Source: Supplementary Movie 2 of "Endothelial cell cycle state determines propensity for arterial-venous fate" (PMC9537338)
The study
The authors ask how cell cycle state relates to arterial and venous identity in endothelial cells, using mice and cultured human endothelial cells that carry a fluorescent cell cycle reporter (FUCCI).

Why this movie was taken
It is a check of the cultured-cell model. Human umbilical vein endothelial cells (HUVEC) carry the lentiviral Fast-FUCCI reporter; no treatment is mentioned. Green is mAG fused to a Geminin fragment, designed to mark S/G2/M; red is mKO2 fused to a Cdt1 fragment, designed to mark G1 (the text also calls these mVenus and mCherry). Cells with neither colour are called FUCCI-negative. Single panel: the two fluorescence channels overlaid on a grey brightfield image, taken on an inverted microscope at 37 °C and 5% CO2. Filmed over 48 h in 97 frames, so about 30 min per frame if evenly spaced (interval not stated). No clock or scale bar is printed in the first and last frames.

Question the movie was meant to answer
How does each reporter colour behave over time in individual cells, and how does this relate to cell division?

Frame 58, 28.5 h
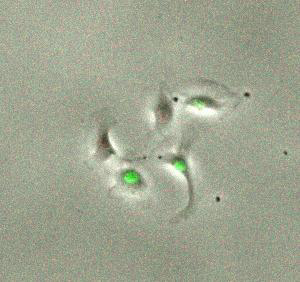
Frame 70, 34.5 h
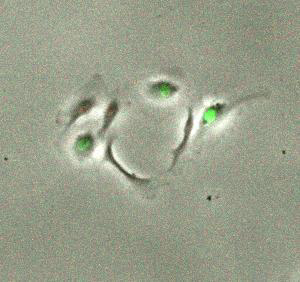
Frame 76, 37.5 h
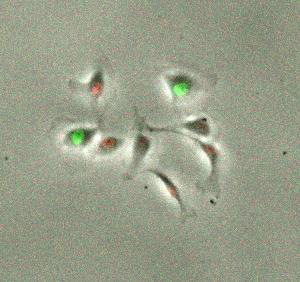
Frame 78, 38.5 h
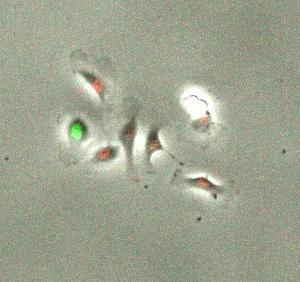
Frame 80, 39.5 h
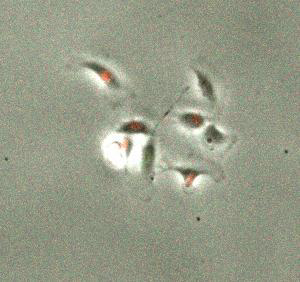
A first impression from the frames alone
Daughters' G1 lengths roughly follow their mother's cycle length, a memory that crosses division. Frames and notes: the fastest granddaughter (cycle about 10.5 h) gave two daughters that both left G1 after about 6 h. The slowest (about 19-20.5 h) gave two daughters still in G1, or only starting to leave it, about 12 h after birth. The intermediate mothers gave about 6 and 7 h, and a discordant pair of about 8 and 15 h. The notes discuss similarity between sisters, but not this mother-to-daughter ordering. Inference: a heritable state, such as mother-cell DNA damage, p21 or stored mitogen signal (cyclin D), may set daughter G1. Established: in other human cells, maternal p21 and mitogen history can bias the daughters' proliferation decision. Caveats: one founder, four mothers, and probable rather than certain parentage for some cells. Shared position or a slow time trend could give the same order.

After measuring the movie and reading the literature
Slow mothers do not reliably have slow daughters
In one small family of dividing human vein cells the individual timings are real, but the proposed link between a mother's cycle and her daughters' first phase clearly fits only two of four mothers, is contradicted by a third on the likelier family tree, and cannot be told from chance or from crowding.

Two of four mothers clearly fit the claim. The movie follows one vein endothelial cell for 48 h as it founds a colony; the first reader proposed that slow-cycling mothers give daughters with long G1. The tests this needs, many founders and unrelated cells matched for position, cannot be run on one clone. Those that can be run do not establish it.

I rebuilt the family tree and measured red and green in each nucleus. The timings stand. Granddaughter A1 cycled in about 10.5 h and her daughters left G1 after 6.5 and 7 h. Z took about 19 h, and both her daughters were still predominantly red 12 h after birth. Y's daughters took 6 and 7 h; X's took 8.5 h and at least 15.5 h.

The order is weak. Where the branches touch, one cell is red half an hour after B's division (value 18), whereas eight undisputed newborns of that age read 1-11. It is therefore probably A's daughter and becomes Y. Y then has a cycle of about 18 h, yet daughters as fast as A1's. The rank correlation is 0.4 (P = 0.375), or 0.8 (P = 0.17) on the alternative tree. Across eight mothers, G1 against G1 gives 0.42, P = 0.15; uncensored pairs give 0.09. Short G1 is not kept in A1's grandchildren.

Some results lean the other way. All correlations are positive, and mother's full cycle on the alternative tree reaches 0.60, P = 0.063. With four mothers a moderate memory could be missed. I claim only that it is not shown.

Crowding is at least as good a rival: among six daughters, closer neighbours went with longer G1 (rho -0.81, P = 0.036). That test was post hoc, with hand-placed positions, dependent sisters and unequal ages. A slow lengthening with time may contribute. A grandmother effect fits the favoured tree but has a one-in-three chance, and vanishes on the other. Nothing reports p21, damage, CDK2 or cyclin D, so mechanism is untested.

The source paper uses the movie to show the colour sequence; the figures I opened that use these cells (Figs 5 and 6, Supplementary Figs 4 and 5) contain no lineage timing. The nearest study, FUCCI pedigrees in NIH3T3 cells, already finds strong sister and significantly weaker mother-daughter resemblance; others agree that ancestral or phase-length links are weak even where p21 is inherited. Nothing significant is left as new.

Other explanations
1. Crowding or position, about 15%. For: among six daughters of X, Y and Z, distance to the two nearest neighbours at f74-78 falls as G1 rises, rho -0.81, exact one-sided P 0.036 (distances): the only nominally significant test here. Against: post hoc, hand-placed positions, unequal ages (Z's daughters newly born), sisters not independent; A1a had fast G1 at 40 px, though it was already green then. Distance from colony centre: rho -0.46, P 0.19.
2. Slow time trend, about 10%. For: A1's line goes 5, then 6.5-7, then about 8 h or more; birth time vs G1 over 18 cells rho 0.41, P 0.09. Against as sole cause: daughters born within 3.5 h (f66-73) span 6 h to more than 15 h, and those born between (Y's) are fastest.
3. Heritable mother state (p21, damage, mitogen history), about 15%. For: A1 and Z families; all correlations positive; biased inheritance known in RPE1 cells (PMC5364389). Against: Y family, discordant X pair, lost in the next generation; no sensor.
4. Grandmother-level memory, about 8%. For: on the favoured tree the A branch averages 6.6 h and the B branch at least 12.3 h; cousin correlations without strong mother-daughter ones are published (PMC7018508). Against: one of only three possible pairings, so P is 1/3; on the alternative tree the branches are equal (9.4 and 9.5 h); A and B barely differ in cycle (13 and 14.5 h).
5. Tracking error: a Y/X parentage swap moves rho from 0.4 to 0.8 and an Xb/Za swap does nothing; neither gives significance.
6. Reporter or display artefact: red falls as green rises in the completed tracks, so colour overlap or bleaching does not create the timings.

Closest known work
NEAREST: PMC6564046 (opened, passages), NIH3T3 FUCCI pedigrees, 123 lineages in 15% serum: strong sibling correlation, significantly smaller parent-progeny correlation, G1 less correlated than S/G2/M. Same reporter logic and question; differs in cell type and in scale. What is left as new here: only that the cells are HUVEC, without a significant result.
PMC7018508 (opened, passages): sister and cousin cycle lengths correlate while ancestral correlations fade; notes censoring bias; neuroblastoma and mouse ES cells.
PMC5364389 (opened, passages): p21 carried from mother G2 to daughter G1 (R 0.75), sister G1 lengths R 0.53, mother G2 length not correlated with daughter G1; RPE1 with a p21 sensor, which this movie lacks.
PMC6423720 (opened, passages): sister phases correlated, mother G2 and daughter G1 durations uncoupled.
PMC7736809 (opened, passages): review of mother-cycle mitogen and damage sensing.
Abstract only: PMC12271079, PMC10359942.
My searches returned no HUVEC mother-daughter G1 study; they match titles and abstracts of open papers only.

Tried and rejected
No duplicated frames and only small, trendless brightness changes. Tested both parentages, both identities of the central red pair, mother cycle and mother G1, four and eight mothers, uncensored pairs alone, sister clustering, birth time, crowding and distance from centre. Only crowding was nominally significant (post hoc, n = 6, not corrected for multiple tests). In a check some G1 values were entered 0.25-0.5 h from the printed crossovers; a check repeats the eight-mother test with exact values and the conclusion is unchanged. Parentage was rechecked against undisputed newborns and a blank-background control. Single tracks do resolve clear red-to-green switches at half-hour steps, but I have no positive control for detecting a correlation, and four mothers give little power. Six of the sixteen daughter G1 values are incomplete at the movie's end.

